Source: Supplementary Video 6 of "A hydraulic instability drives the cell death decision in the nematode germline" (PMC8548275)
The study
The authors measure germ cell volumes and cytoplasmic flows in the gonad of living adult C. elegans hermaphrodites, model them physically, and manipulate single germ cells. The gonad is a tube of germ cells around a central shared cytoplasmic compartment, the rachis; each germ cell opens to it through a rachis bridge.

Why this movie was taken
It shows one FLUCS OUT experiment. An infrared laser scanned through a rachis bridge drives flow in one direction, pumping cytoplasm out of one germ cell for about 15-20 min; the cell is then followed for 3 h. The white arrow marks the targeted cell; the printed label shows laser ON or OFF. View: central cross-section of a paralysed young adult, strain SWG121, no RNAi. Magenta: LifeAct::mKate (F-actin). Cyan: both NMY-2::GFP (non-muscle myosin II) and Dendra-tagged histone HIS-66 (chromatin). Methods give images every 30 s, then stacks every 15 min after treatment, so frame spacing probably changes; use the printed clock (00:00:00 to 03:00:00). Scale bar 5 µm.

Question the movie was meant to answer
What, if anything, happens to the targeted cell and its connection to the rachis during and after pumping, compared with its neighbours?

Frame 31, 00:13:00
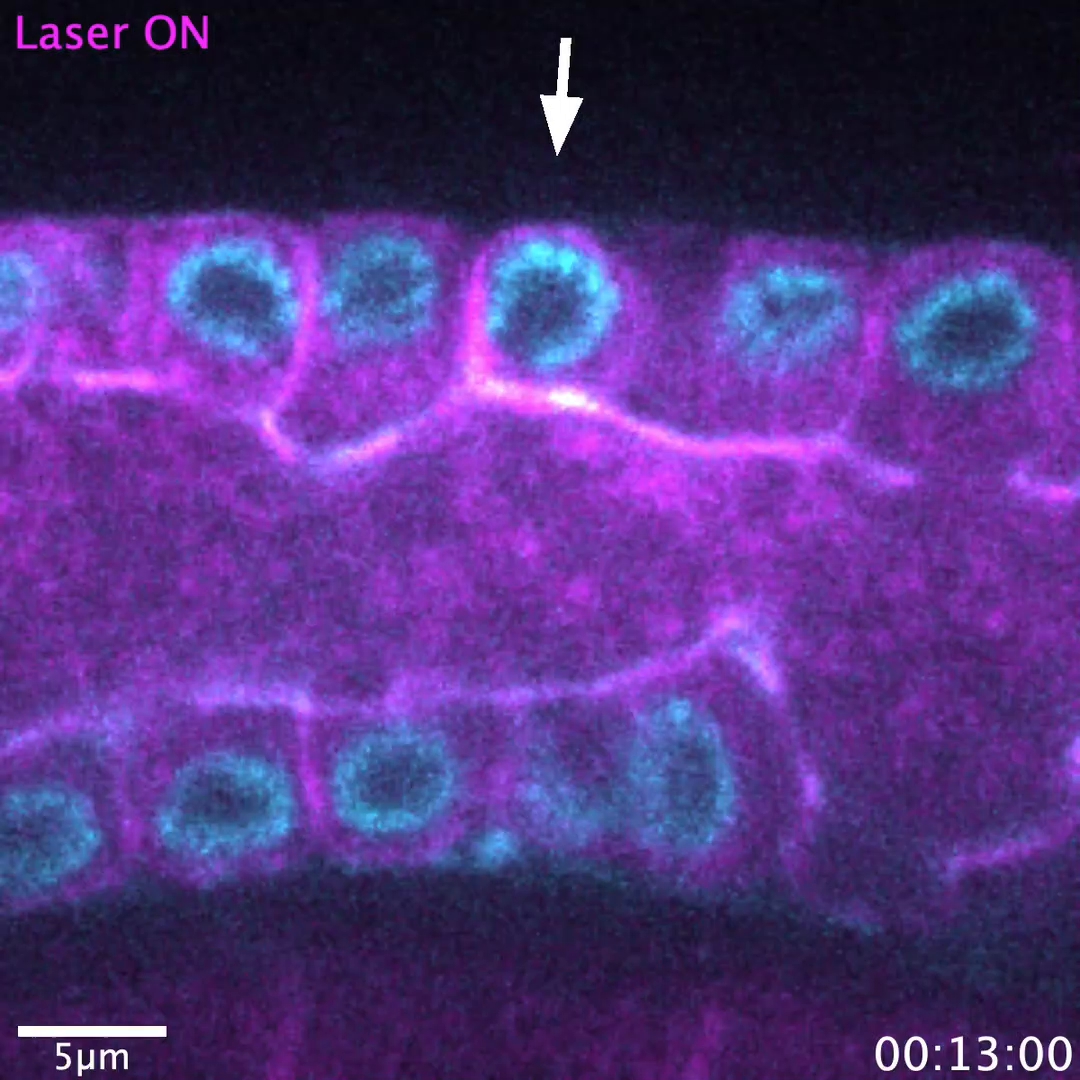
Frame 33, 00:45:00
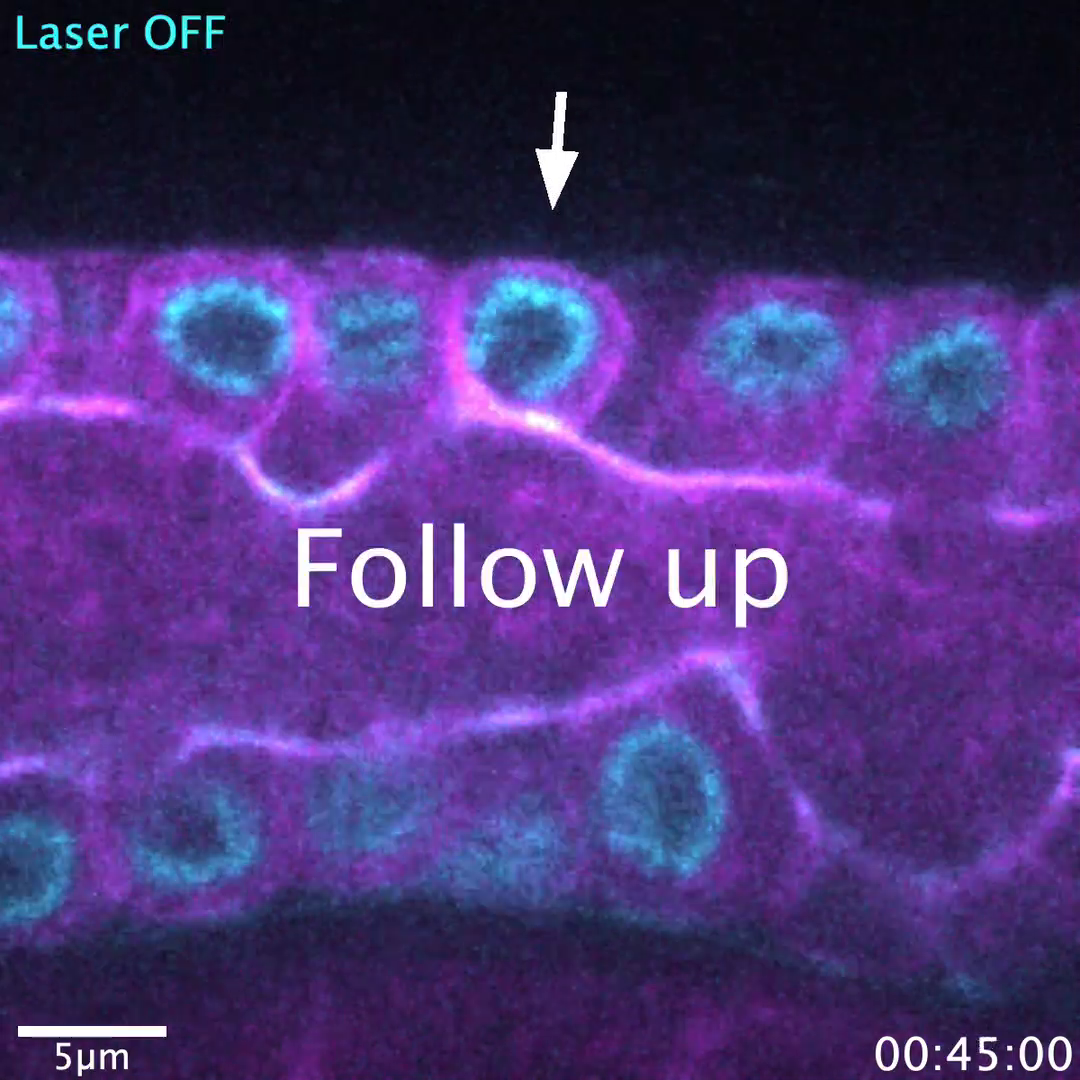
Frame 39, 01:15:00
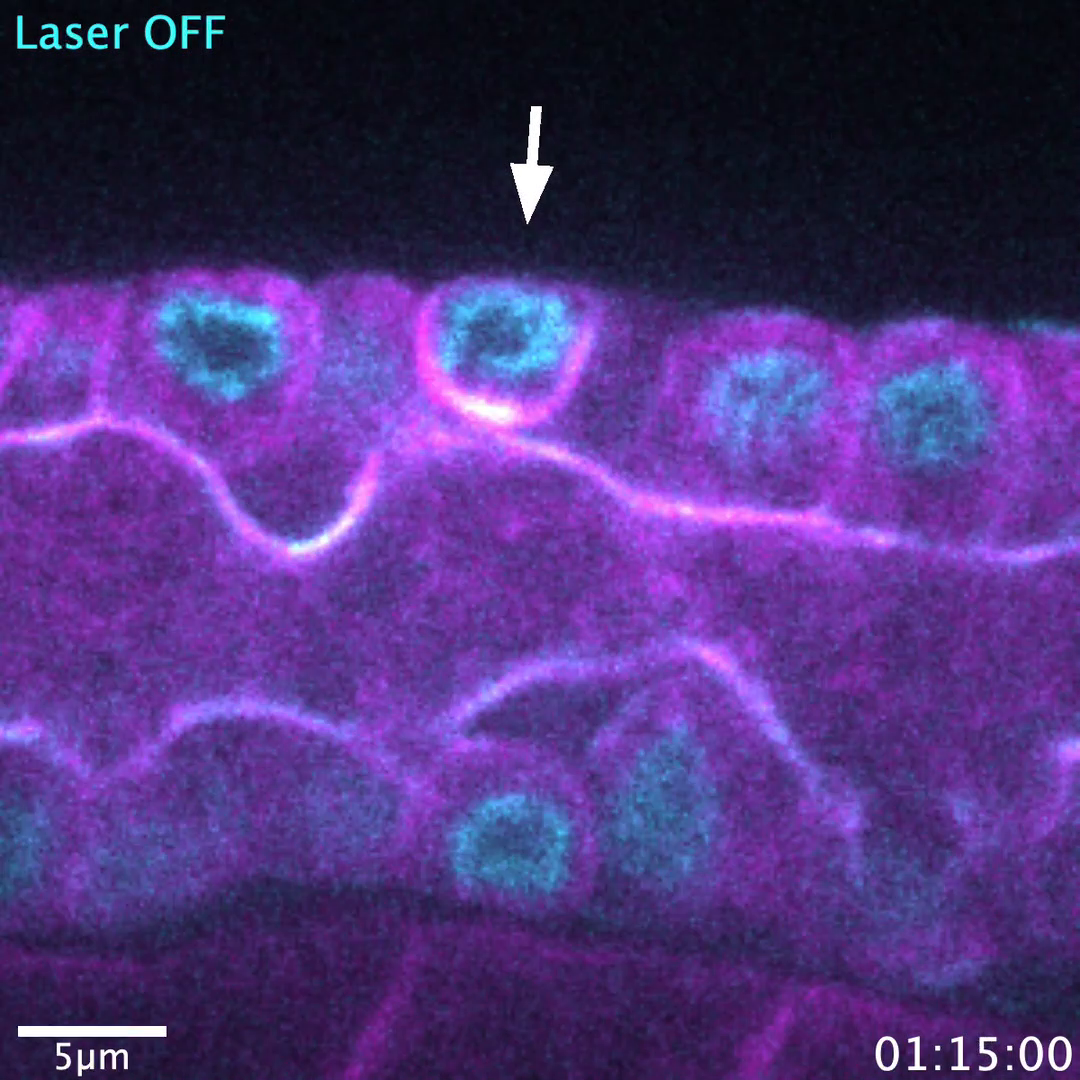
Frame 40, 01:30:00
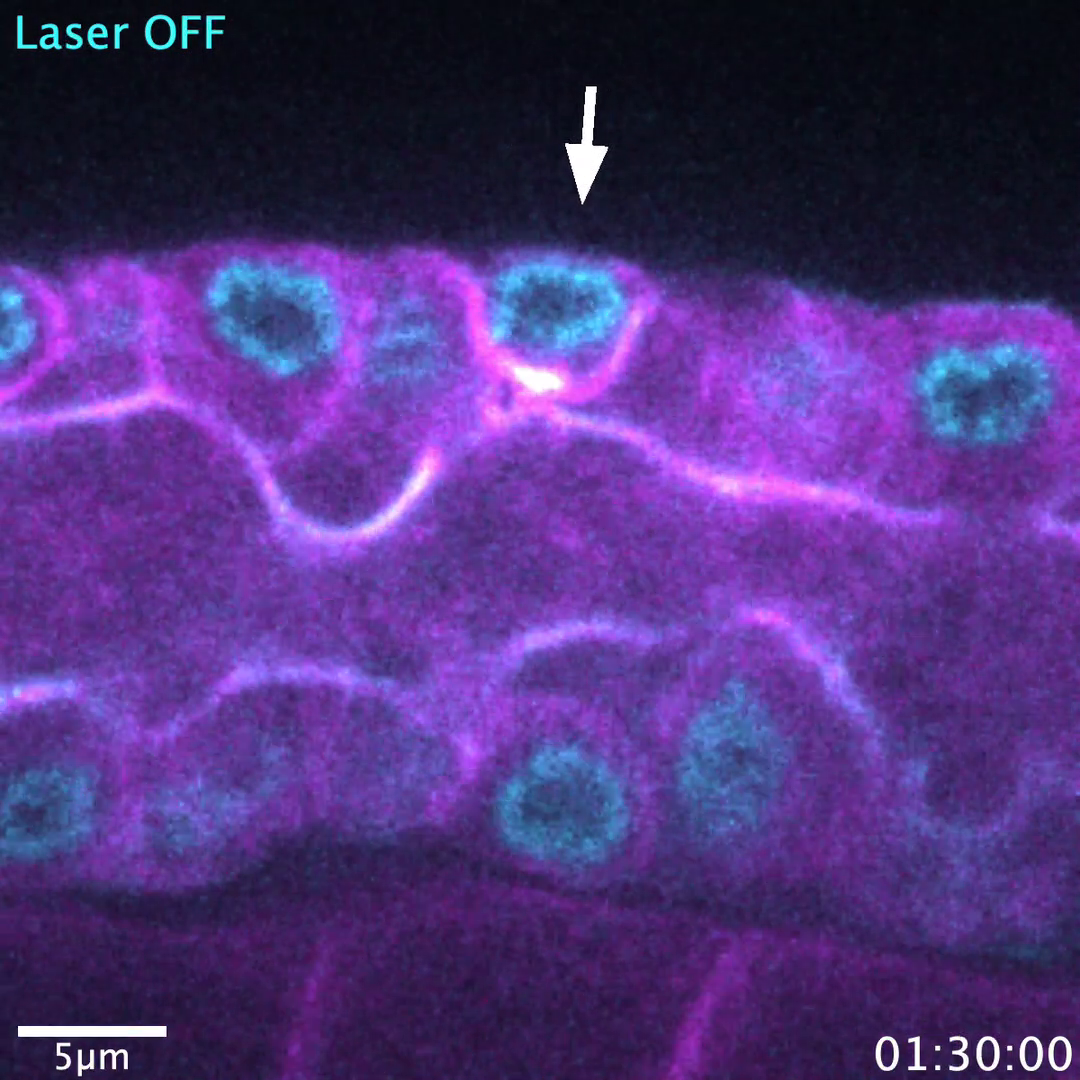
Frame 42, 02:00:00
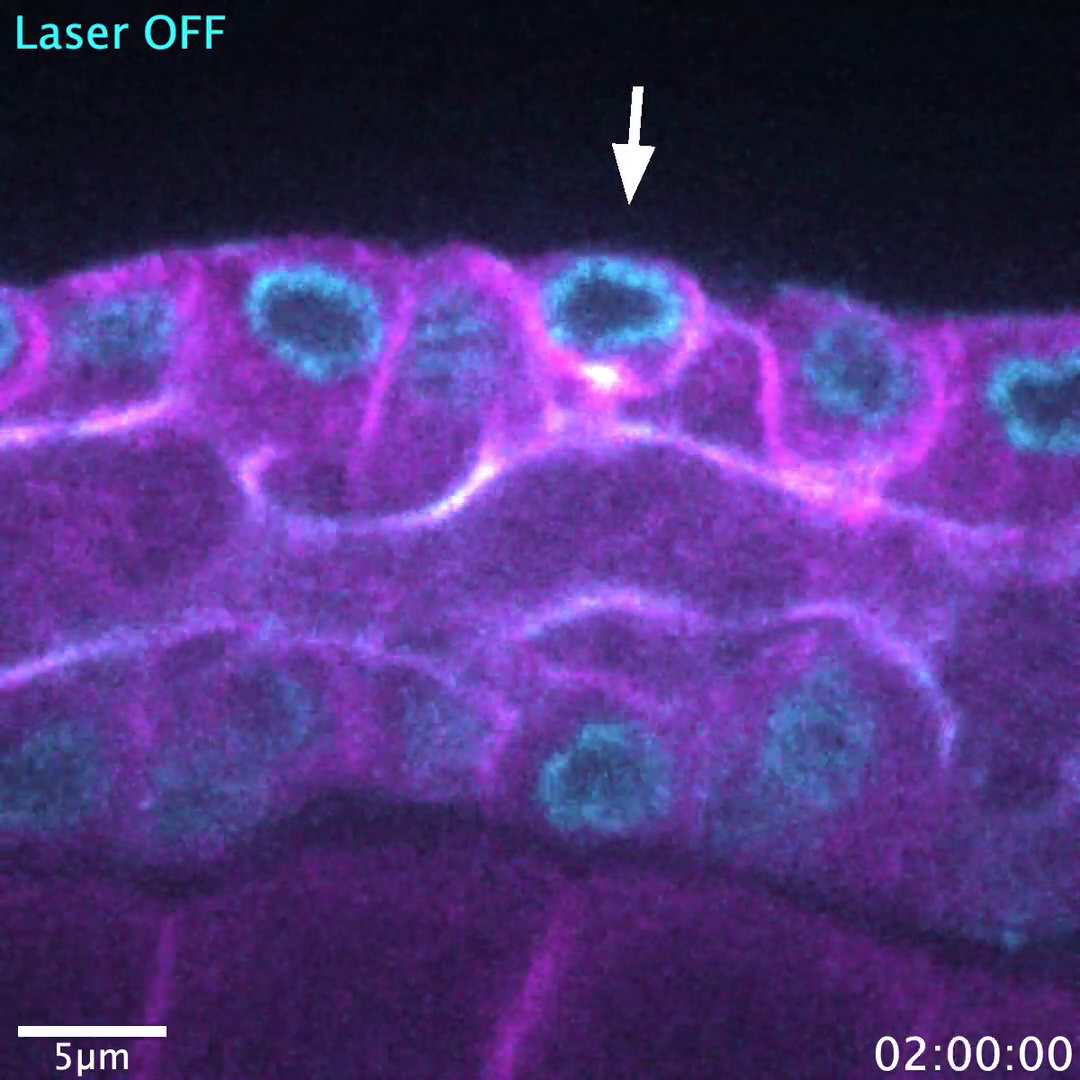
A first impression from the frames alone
The targeted cell keeps shrinking after pumping has ended and its bridge looks closed. Frames: the notes' cross-sections are about 24-25 µm² at 13 min and 45 min, then about 21 µm² by 1 h 15 min and near 20 µm² by 2 h. Most of the height loss falls between 45 min and 1 h. Inference: no laser drives this second step, and it follows a period of near-constant area, so a purely passive drained cell does not explain it. A still-open, narrow channel could let the cell's own contractility expel more cytoplasm. Water could instead leave across the membrane, or the cell could flatten out of the plane. Known: a contractile cell with an open bridge can be hydraulically unstable, with smaller cells expelling fluid more readily. If this loss is real, it is the part of the movie that most directly suggests self-sustained collapse, and it conflicts with full closure at 13 min.

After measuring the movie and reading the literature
A drained germ cell shrinks again, without pumping
In one movie of one worm germ cell, the cell's outline was about the same half an hour after laser pumping, then shrank by roughly a tenth to a fifth as it pulled away from the shared central cytoplasm; dying germ cells were already known to shrink in two steps.

The decisive tests cannot be run here: there are no public stacks for volume, no cytoplasmic tracer for a remaining channel, and no second pumped-out cell. What follows is one cell in one section.

In that cell the observation holds. Its outline falls from 36 to about 25 µm² during pumping, is 24.6 at 45 min, 21.3 at 60 min, and 19.5-21 from 105 min to 3 h. The interval from 13.5 to 45 min is not shown. Because the bright actin line at the cell's base splits in two just then, I retraced it three ways. From 45 to 60 min the actin ridge gives -13%, the inner edge -20%, and a base forced towards the outer line -8%. All three fall, but the size depends on the contour. Height in particular is weak evidence: at the cell's centre it is unchanged at 60 min and falls only by 75 min.

The gap in apical actin leaves this plane by about 6-10 min. At 60 min the cell's base begins to separate from the rachis lining, and from 90 min two lines are clear beneath it. The second loss thus accompanies detachment. The right neighbour keeps its height. In the control movie the one treated cell grows taller, while one untargeted, already detached neighbour loses about 14% of its section in 40 min. Loss after detachment may therefore need no pumping.

The interpretation is partly supported. Contractile shrinkage of a cell already starting to die is likeliest, but expulsion through a narrow bridge, compaction after closure, and hydraulic collapse cannot be separated. Out-of-plane bulging is possible, and the nuclear measures that should exclude a plane shift disagree. Continuous actin in one plane does not prove closure, so no conflict with closure at 13 min is shown.

The source paper reports closure, rounding and more frequent death after pumping, with 10 of 19 cells against 3 of 21; it shows the end state in Fig. 3c and plots volume change only across pumping. I found no later plateau or step in it. Two-phase shrinkage of dying germ cells, before and after channel closure, was described in 2018, and a contractile, size-dependent model in 2024. What is left is a single example of that sequence begun by an external push. Stacks, a tracer and ced-3 animals would decide whether the push alone suffices.

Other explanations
Probabilities for (a) and (b) are alternative routes within the best explanation; (c)-(e) are rivals to it.
(a) Residual narrow bridge with contractile expulsion at 45-60 min (hydraulic self-collapse or apoptotic phase 1), about 0.35. For: published cells expel cytoplasm before closure and bridges stay open for minutes after shrinkage. Against: continuous actin in this plane from about 10 min, and no area loss between 13.5 and 45 min. No tracer test.
(b) Compaction or water loss after closure (published phase 2), about 0.3. For: published order; slow loss in 1 detached control-movie neighbour. Against: the step is quick, and the nuclear measures conflict.
(c) No real loss, or most of it a matter of the contour: the base line splits and the trace follows the cell's own cap, or cytoplasm is left on the rachis side of a constriction, about 0.15 as sole cause. For: splitting, and unchanged central and forced-base height at 60 min. Against: inner-edge area -20%, forced-base area still -8%, width falls at 60 min. It probably accounts for part of the ridge figure.
(d) Constant volume with out-of-plane bulging or a plane shift, about 0.15. For: one section only; other nuclei change appearance between 45 and 60 min; chromatin ellipse -16%. Against: the neighbour's height is flat and the nuclear long axis does not shorten at 60 or 120 min.
(e) Whole-gonad deterioration, about 0.05. For: the rachis narrows late (supplied frames). Against: the target's step comes first and the right neighbour keeps its height.

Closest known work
Nearest: PMC6053125 (opened; PLoS Genet 2018). Apoptotic germ cells shrink in two phases: rapid loss of cytoplasm through an open ring channel, then slower shrinkage after closure with cytoplasmic and nuclear compaction; peripheral F-actin rises 1.4-fold. Same: two-step shrinkage, actin rise, rounding, closure. Differs: spontaneous; its first phase is cell-driven and takes minutes, and nuclei do not shrink in it.
PMC11376560 (opened; PLoS Biol 2024): fated cells shrink 1-2 h before corpses, bridges fully constrict 30-45 min before; small cells contract more effectively and expel cytoplasm until closure. Same explanation, no pumping.
PMC8548275 (source, opened): mechanical induction and instability theory.
PMC6224597 (listed in searches 19 and 31, not opened): actomyosin corset of the rachis.
Left as new: only the timing in 1 pumped cell, similar section at 13.5 and 45 min, then a second fall by 60 min.

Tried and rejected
The first nuclear threshold caught only the nuclear interior and was discarded. The outer-edge nucleus is contaminated by the myosin cap; the chromatin ellipse is noisy (6.1-8.3 µm² at 60-120 min). Left-neighbour height jumps between structures. The CTRL detached neighbour is usable only to about 40 min; later traces range 10.8-16.5 µm² as it leaves the plane or loses its right border. The forced-base contour is jagged and often falls short of the lining at 75-120 min, so it is a partial test, not a true upper bound. Solid-of-revolution volumes (90-95 to 72-77 µm³ from 45 to 60 min) assume symmetry and the ridge contour and are not relied on. Apical contrast is single-plane, near saturation, and cannot show sealing. Video 2 was inspected only. Searches 29-31 found nothing closer.

